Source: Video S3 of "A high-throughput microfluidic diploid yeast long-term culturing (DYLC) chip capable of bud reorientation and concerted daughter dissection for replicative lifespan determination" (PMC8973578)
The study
The authors build a PDMS-on-glass chip with an array of traps that hold single diploid Saccharomyces cerevisiae (strain BY4743) under continuously flowing medium, to follow mother cells and count the daughters they produce. Each trap is two facing pillars forming a wide "bowl" opening upstream (about 8 µm wide) and a narrow orifice downstream (about 3 µm wide). Diploid cells can form new buds next to or opposite the previous bud site.

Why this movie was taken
It is part of the characterisation of how trapped cells and their buds behave under flow. Transmitted-light view, no fluorescent marker; videos were recorded with a CMOS camera and a 60× objective. Three panels side by side show trapped cells with buds at different sizes; each has a printed label at lower left. From the trap shape, upstream is left and the orifice is right. The printed clock runs from 00:00s to 10:00s, apparently 10 s in total, about 0.1 s per frame. Scale bar 5 µm.

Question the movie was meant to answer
How, if at all, do a trapped cell and its bud move under flow, and does this differ with bud size?

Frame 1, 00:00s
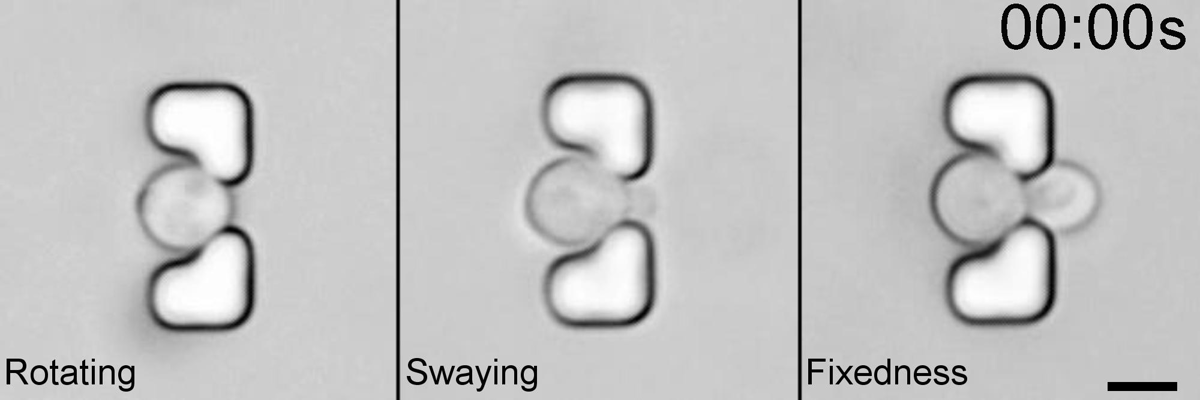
Three diploid yeast mothers sit in the bowls of their traps, each pressed by flowing medium against the two pillars, with only part of the cell surface touching them. A budding yeast grows its daughter from one selected site: polarised secretion delivers membrane and wall material to the bud, which stays joined to the mother through a narrow, septin-ringed neck. Because both walls are stiff, mother and bud should turn largely as one body, so the bud could act as a handle for the flow or as an anchor against the pillars. Bud growth takes tens of minutes or more, so movement within these 10 s would be mechanical rather than growth.

The three cells differ in how far budding has gone. The first is nearly round, with only a small dark thickening on its upstream edge, which could be a very young bud but is not yet a clear one. The second has a small, faint bud, about 2 µm across, pointing into the orifice without filling it. The third has a bud of roughly 5 µm already beyond the orifice, wider than the gap, with the junction to its mother held between the pillars. The authors' labels predict rotation, swaying and fixedness respectively, but a single frame cannot yet show any motion.

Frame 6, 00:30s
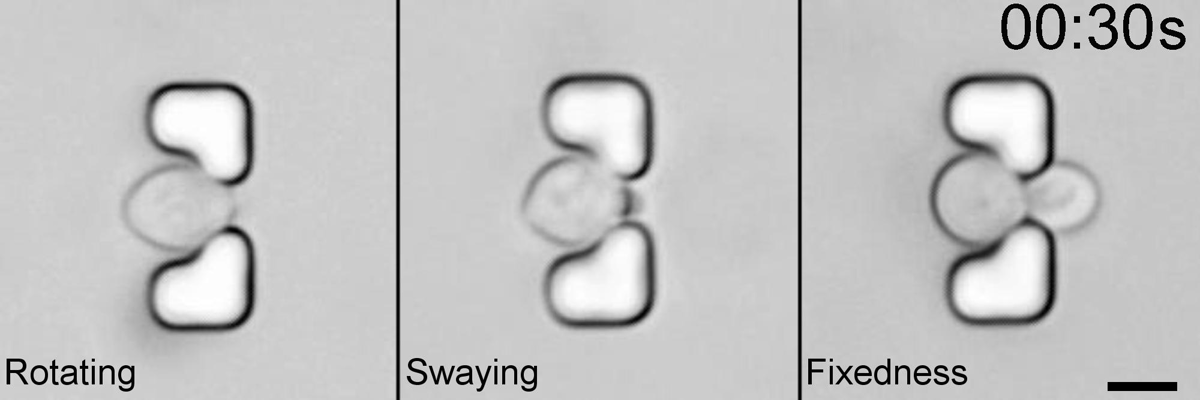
The flow is turning the two less-budded cells within their traps, while the large-budded cell stays put. Six samples of about 0.1 s each cover only half a second, far too short for growth; a stiff-walled yeast is also unlikely to reshape this fast and return. The first mother switches between a compact round outline and an egg shape tapering upstream, best explained by an elongated cell tumbling out of the image plane. At 00:18 a small dark tip caps the tapered end, and at 00:06 and 00:24 a dark spot lies on the face of the compact cell. My earlier "nearly round" was therefore probably one view of an egg-shaped cell.

The second mother alternates at each sample between a round outline with a grey or pale bud and an outline pointed upstream with the bud hidden. The pale bud brightens from 00:12 to 00:24 while a dark edge in the orifice grows between 00:06 and 00:30. Its bud probably tips through the focal plane while the gap limits its swing. The third cell's neck stays between the pillars, consistent with its bud acting as an anchor. Uneven fluid drag probably drives the turning, but sampling is too coarse to establish direction, true rate or full revolutions.

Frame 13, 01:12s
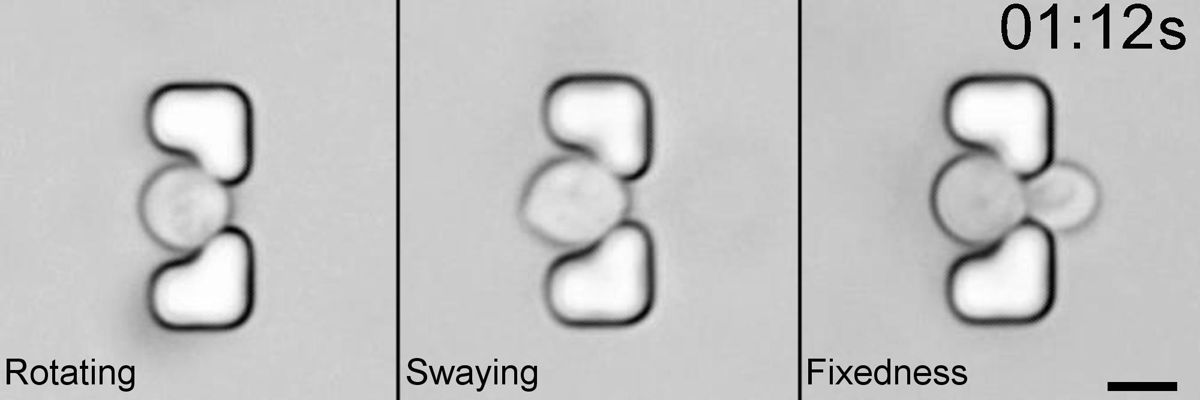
The flow keeps turning the two less-budded mothers, and the first now shows why it has a handle: a tiny pale projection, probably a young bud, appears at its upstream tip at 00:36. A tenth of a second later this mother is compact and stays so to 01:12, with a dark upstream mark at 01:00 and a dark central spot at 01:06, as expected if the long axis and bud swung toward the optical axis. The bud is too small to catch between the pillars, so it probably limits turning very little.

The second mother's bud stays in the orifice but changes at every sample. Pale views at 00:36, 00:48 and 01:00 grow fainter as the mother turns from round to oval, and the bud is hardly visible by 01:12. Between them a dark band at 00:42 gives way to a plain grey bud by 01:06. Most likely it rocks above and below focus, with each sample catching a slightly different moment of the swing.

The large-budded cell remains locked.

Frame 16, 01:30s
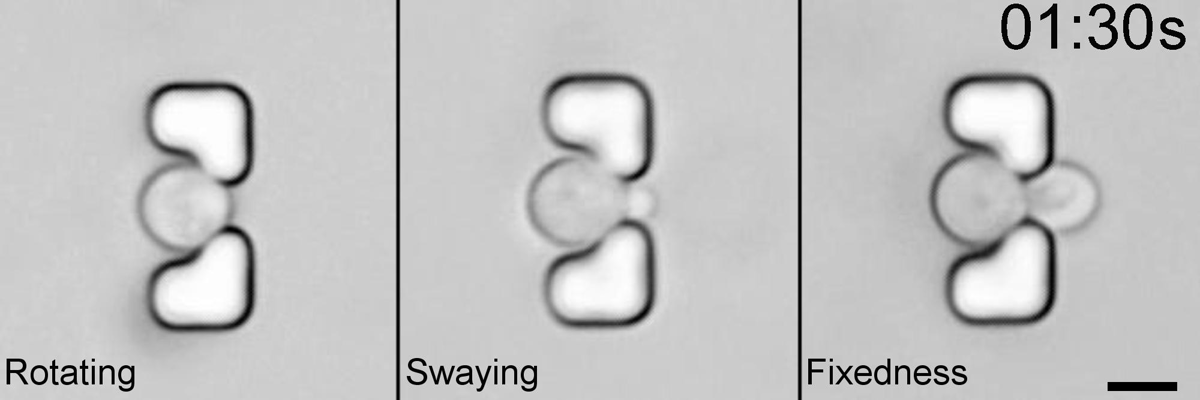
The flow keeps rocking the small-budded mother about its orifice, and the bud returns to the gap after each excursion, as swaying rather than free turning would produce. Hardly visible at 01:12, the bud shows faintly beyond the gap at 01:18, gives way to a dark edge at 01:24 while the mother is pointed upstream, and is clear and pale again at 01:30 with the mother round. Mother and bud thus change together, as expected if their stiff walls and neck make them tilt as one body. Alternation at nearly every 0.1 s sample means the true rocking could be faster than it looks.

The first mother briefly shows a small dark-edged bump on its upstream side, then a dark ring-like spot near its centre, then neither. This probably is its tiny bud, or a bud scar, turning from profile to face-on, though a vacuole could make the spot. The large-budded cell remains locked through the same 0.3 s.

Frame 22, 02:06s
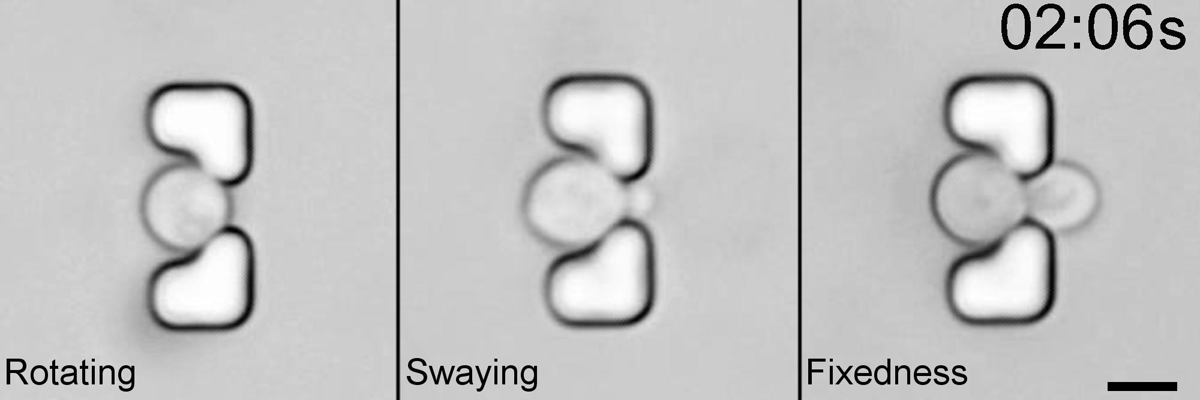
The flow drives both less-budded mothers in repeating cycles, so these look like steady mechanical motions rather than random jostling. The small-budded mother swaps pose every 0.1 s: round with a pale bud, then pointed upstream with a dark edge in the orifice. The swings are not identical: by 02:00 a grey bud shows beyond that edge, and at 02:06 the mother is slightly oval with a fainter bud. Such slow drift is what a regular rocking of about 5 per second, or a faster rate folded down by the sampling, would give. The bud stays at the gap throughout.

The first mother repeats a different sequence about every 0.3 s: an upstream bump (01:36, weaker at 01:54), a dark central spot (01:42, 02:00), then a plainer outline (01:48, 02:06). This matches the order before 01:30 and favours repeated turning carrying the tiny bud or scar around, though hidden motion between samples leaves direction and full revolutions unproven.

The large-budded cell remains locked.

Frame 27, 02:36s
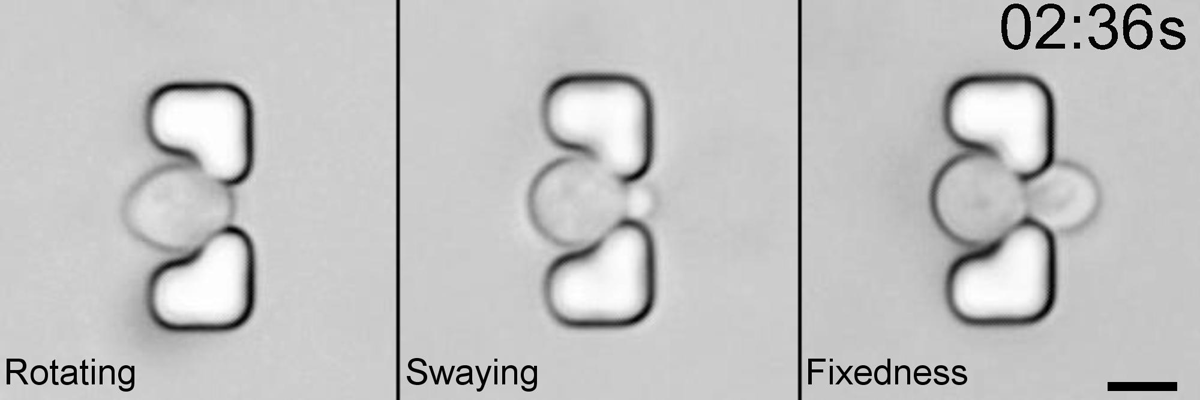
The flow is still rocking the small-budded mother, and its motion now looks like a continuous tilt rather than a switch between two poses. Over this 0.5 s the bud goes from faint and pale to grey, nearly hidden, faint again, replaced by a dark edge in the gap, and finally clear and pale. The mother is intermediate at 02:12, pointed upstream at 02:18 and 02:30, and round at 02:24 and 02:36. Mother and bud probably tilt together through the focal plane while the orifice limits the swing; coarse sampling picks out different phases.

The first mother repeats bump, central spot and plainer outline from 02:12 to 02:24. At 02:36, where a spot was due, it is egg-shaped and tapers upstream. My 0.3 s cycle was therefore not strict: its turning rate or axis may drift, or sampling may be slipping relative to it. Reorienting this far shows how little holds it.

The large-budded cell remains locked.

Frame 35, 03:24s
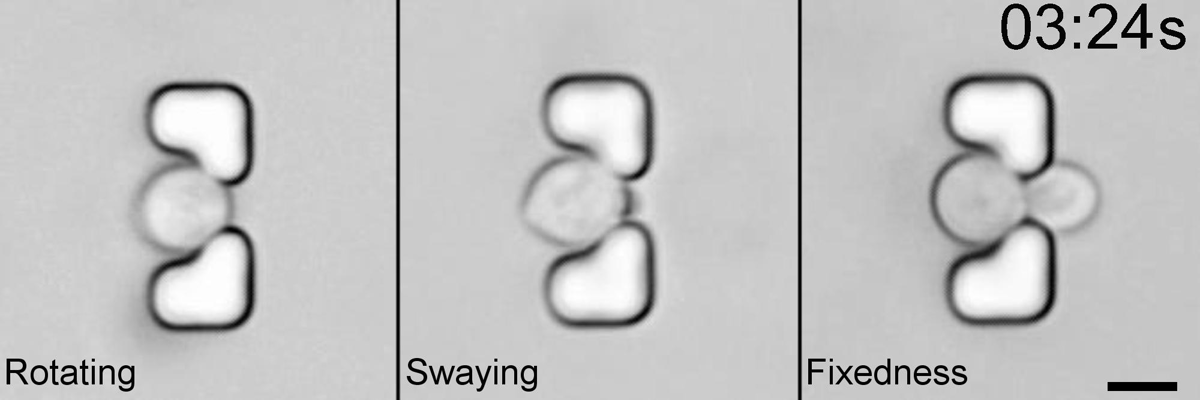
The flow is still turning the least-budded mother, now alternating quickly between lengthwise and compact views. She is egg-shaped at 02:36 and 02:42, with a tiny pale projection at her upstream tip, then compact at 02:48 with a dark ring on her face, and lengthwise again at 02:54 with a very faint feature in the orifice. If tip, ring and orifice feature are the same bud, it was upstream, on the face and downstream at successive samples, which would fit end-for-end turning, though another scar or edge could produce one of them. At 03:00 she tapers slightly, with an upstream bump and a dark spot near one pillar; a central ring follows, then a plain outline, another bump at 03:18 and neither by 03:24. Coarse sampling probably drifts through faster turns.

The small-budded mother keeps tilting about the gap. At 02:54 a dark band and a grey bud beyond it appear together, so the recurring "dark edge" is probably the neck region or mother's end, not the bud itself. The bud stays at the orifice throughout.

The large-budded cell remains locked.

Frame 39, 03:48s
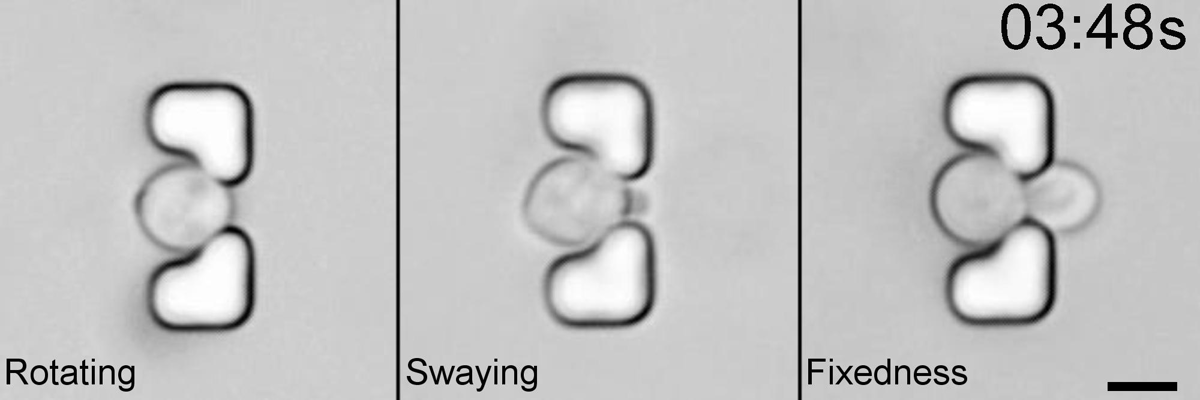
The flow keeps tilting the small-budded mother about the orifice. Over these 0.4 s she alternates at every sample: pointed upstream with a dark band in the gap, then round with a bright bud. At 03:48 a grey bud shows beyond the band, whereas at 03:24 and 03:36 it was barely visible, so successive samples catch slightly later or earlier phases of the swing. In transmitted light a refractile cell can look bright on one side of focus and dark on the other, so the bright and grey views are probably the bud on opposite sides of the focal plane. The bud never leaves the gap, which fits swaying as a stiff mother-bud pair.

The least-budded mother stays fairly compact and roughly resumes her 0.3 s order: a dark ring toward the upstream side at 03:36, plainer outline at 03:42, dark upstream bump at 03:48. The lengthwise views around 02:36–02:54 were therefore probably other moments of the same turning rather than a separate behaviour.

The large-budded cell remains locked.

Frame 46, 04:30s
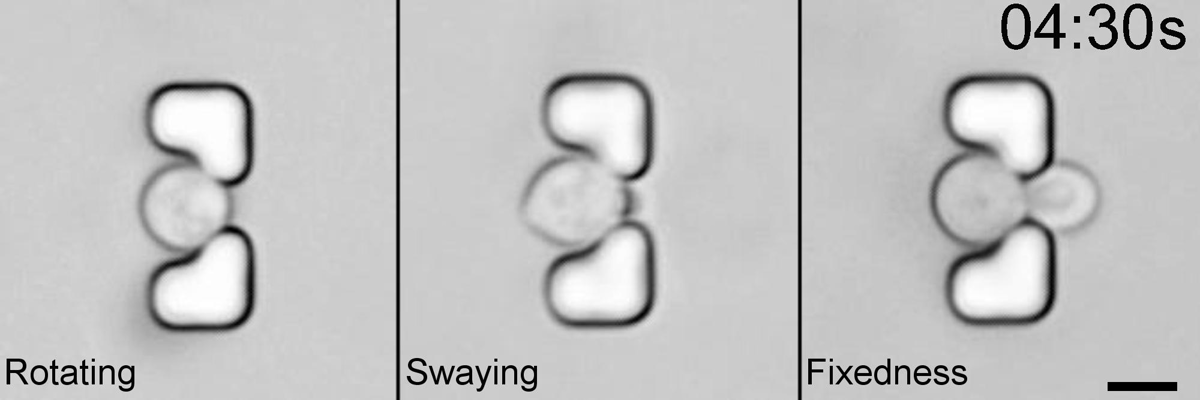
The flow again swings the least-budded mother lengthwise, and the order of views now better supports end-for-end turning. Over these 0.7 s she shows an upstream bump, a dark off-centre spot and a plainer outline. At 04:12 she is egg-shaped with a faint feature in the orifice, followed by a pointed upstream tip at 04:18, a central ring at 04:24 and a plain round outline at 04:30. An orifice feature also preceded an upstream bump around 02:54–03:00. Probably one tiny bud is carried around, too small to wedge in the gap, but the passage between ends falls between samples, and features at both poles remain possible.

The small-budded mother keeps swaying. Her bud is grey at 04:00 and faint at 04:12 while she looks fairly round, so the pairing of round mother with bright bud is not strict; these are probably intermediate tilts. The bud returns bright to the gap at 04:24.

The large-budded cell remains locked at its neck.

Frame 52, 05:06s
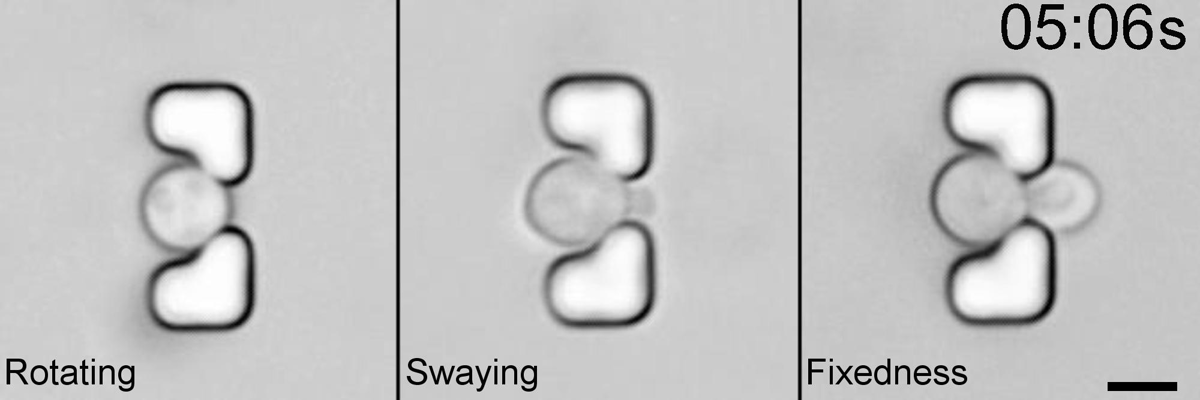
The flow keeps the small-budded mother swaying, and successive views slide steadily through the swing. Over these 0.6 s she first alternates between a pointed mother with a dark band in the gap and a round one with a bright bud. By 04:54 she is blunter, with a grey bud beyond the band; at 05:00 the bright bud has faded and she is slightly oval, and at 05:06 she is round with a grey bud and no band. Round views thus occur with either a bright or a grey bud, as expected if the stiff pair passes through similar orientations with the bud on opposite sides of focus. The mother's own tone also shifts from pale to grey, so she may bob slightly as well as tilt.

The least-budded mother goes lengthwise at 04:42, then shows an upstream bump, a central spot and a plainer outline. No clear orifice feature precedes the bump this time, so end-for-end turning gains no new support, though repeated turning does.

The large-budded cell remains locked.

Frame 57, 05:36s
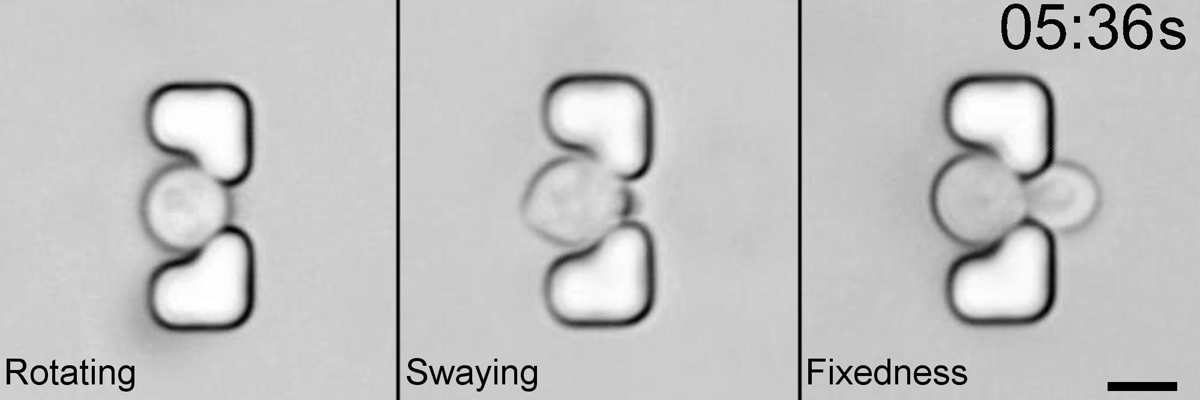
The flow is rocking the small-budded mother with a fairly regular beat. At 05:12, 05:24 and 05:36 she points upstream while the dark band in the gap strengthens; at 05:06, 05:18 and 05:30 she is round while her bud goes from grey to faintly pale to bright. Each series changes gradually, as expected if sampling catches successively later or earlier phases of a stiff pair's swing. Similar grey-bud-beyond-band views came near 02:00, 02:54, 03:48 and 04:54, about a second apart, so the rhythm probably sits close to five swings per second, or is a faster one folded down by sampling.

The least-budded mother regains support for end-for-end turning: a faint orifice feature at 05:12 precedes an upstream bump at 05:18, and she goes egg-shaped at 05:24, pointed upstream at 05:30, then compact with a central ring at 05:36, much as at 04:12–04:24. Features at both poles still cannot be excluded.

The large-budded cell remains locked.

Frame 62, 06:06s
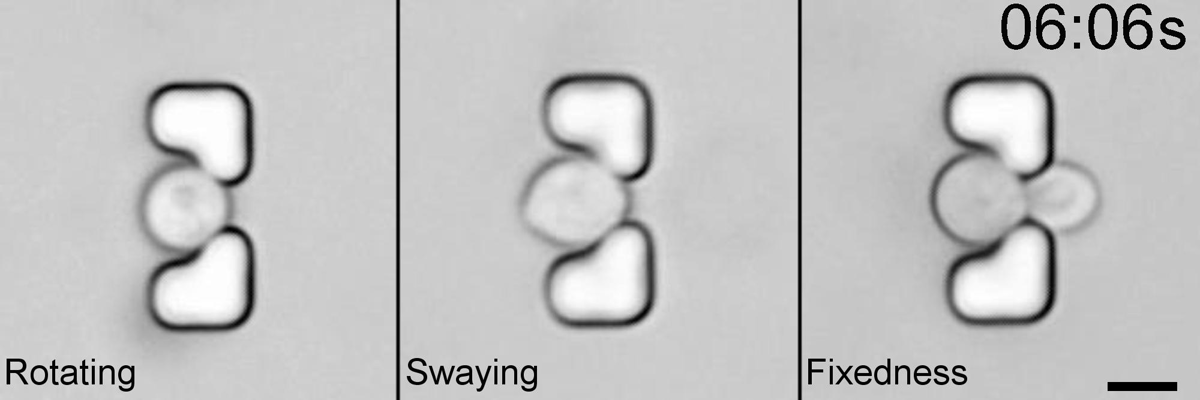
The flow has carried the small-budded mother through the same slow sequence of views as before, supporting a regular sway. Over this 0.5 s she points upstream with a dark band, then is round with a bright bud. At 05:48 a grey bud appears beyond the band, about 0.9 s after the last such view, as the roughly one-second recurrence predicted. The bright bud then fades, a grey bud without the band follows, and by 06:06 she is pointed again with her bud hidden, probably tilted out of focus or under the mother's edge.

The least-budded mother turns lengthwise at 05:54 with a faint orifice feature, followed by a dark upstream bump and then a dark spot on her face. At 06:00 the bump appears together with a separate dark spot beside one pillar, so not every spot is the bud. If the feature, bump and final spot are one tiny bud, it passes from one end to the other within a single sample, roughly half a turn, though the direction and any added whole turns stay hidden.

The large-budded cell remains locked.

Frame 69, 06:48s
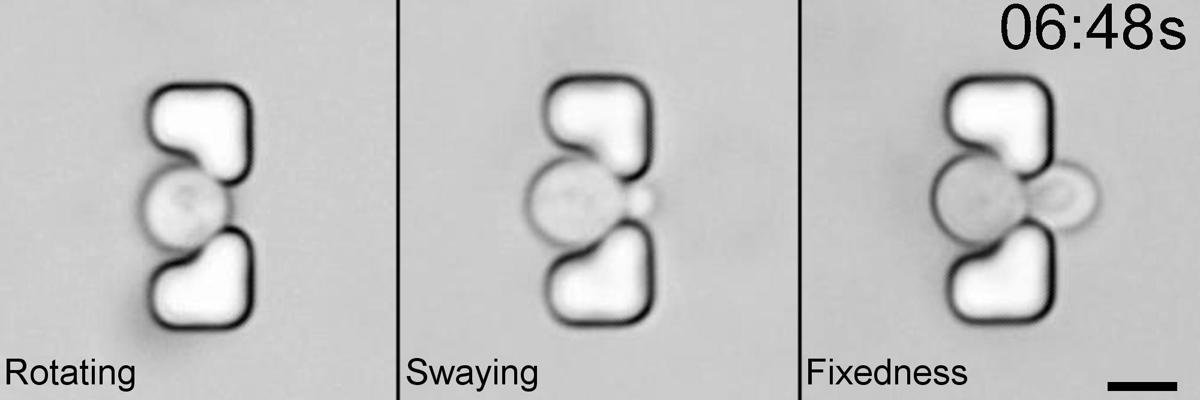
The flow is now carrying the least-budded mother through a longer repeating sequence. A faint orifice feature, a dark upstream bump and an off-centre spot appear at 06:36–06:48, 0.7 s after the same series at 05:54–06:06; an orifice feature and bump also appeared 0.7 s before that. The pointed upstream tip at 06:12, followed by a compact view with a ring, likewise repeats 05:30–05:36. Such recurrence suggests she completes a whole number of turns every 0.7 s. If bump and tip are the same tiny bud, it is back upstream within 0.2 s (06:00 to 06:12), as about four turns per 0.7 s, or three in the opposite sense, would give. Features at both poles, or faster turning, could also explain this.

The small-budded mother keeps swaying. Her grey bud reappears beyond the band at 06:42, 0.9 s after 05:48, again matching the roughly one-second recurrence, and the bud is bright in the gap by 06:48.

The large-budded cell remains locked.

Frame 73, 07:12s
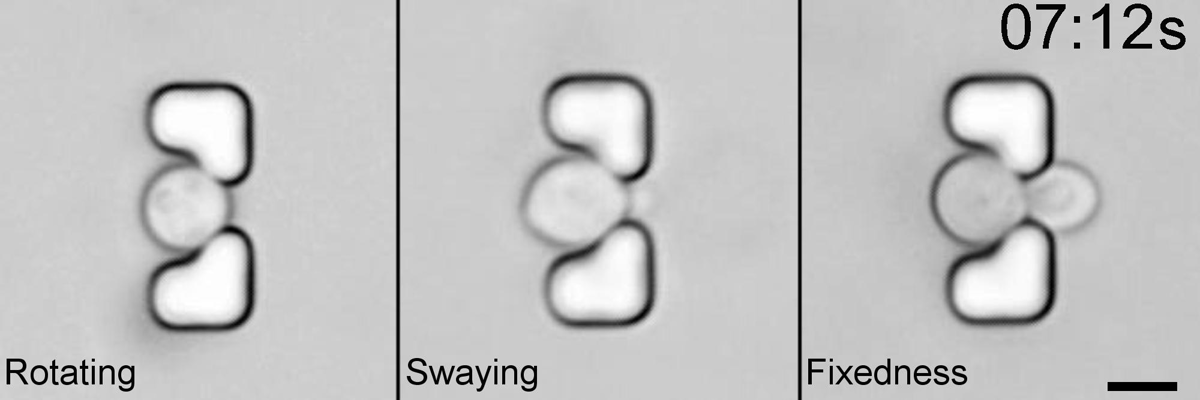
The flow has brought the least-budded mother back to the pointed-tip view on schedule, which strengthens the case for regular turning. She shows an off-centre spot at 06:48, goes egg-shaped with a tiny upstream projection at 06:54, then is compact with a central ring at 07:00. The same tip and ring appeared 0.7 s earlier (06:12–06:18) and 0.7 s before that. This favours one stiff body returning to the same orientation, although the direction and number of turns in each 0.7 s stay hidden between samples.

The small-budded mother keeps swaying: the bright bud of 06:48 is dimmer at 07:00 and faint at 07:12, with the mother now oval. Between these views, a grey bud lies beyond the band at both 06:54 and 07:06. Since it was also seen at 06:42, this view spans several swings rather than marking one moment, so my 0.9 s interval was less precise than I implied. The bud still stays at the gap.

The large-budded cell remains locked.

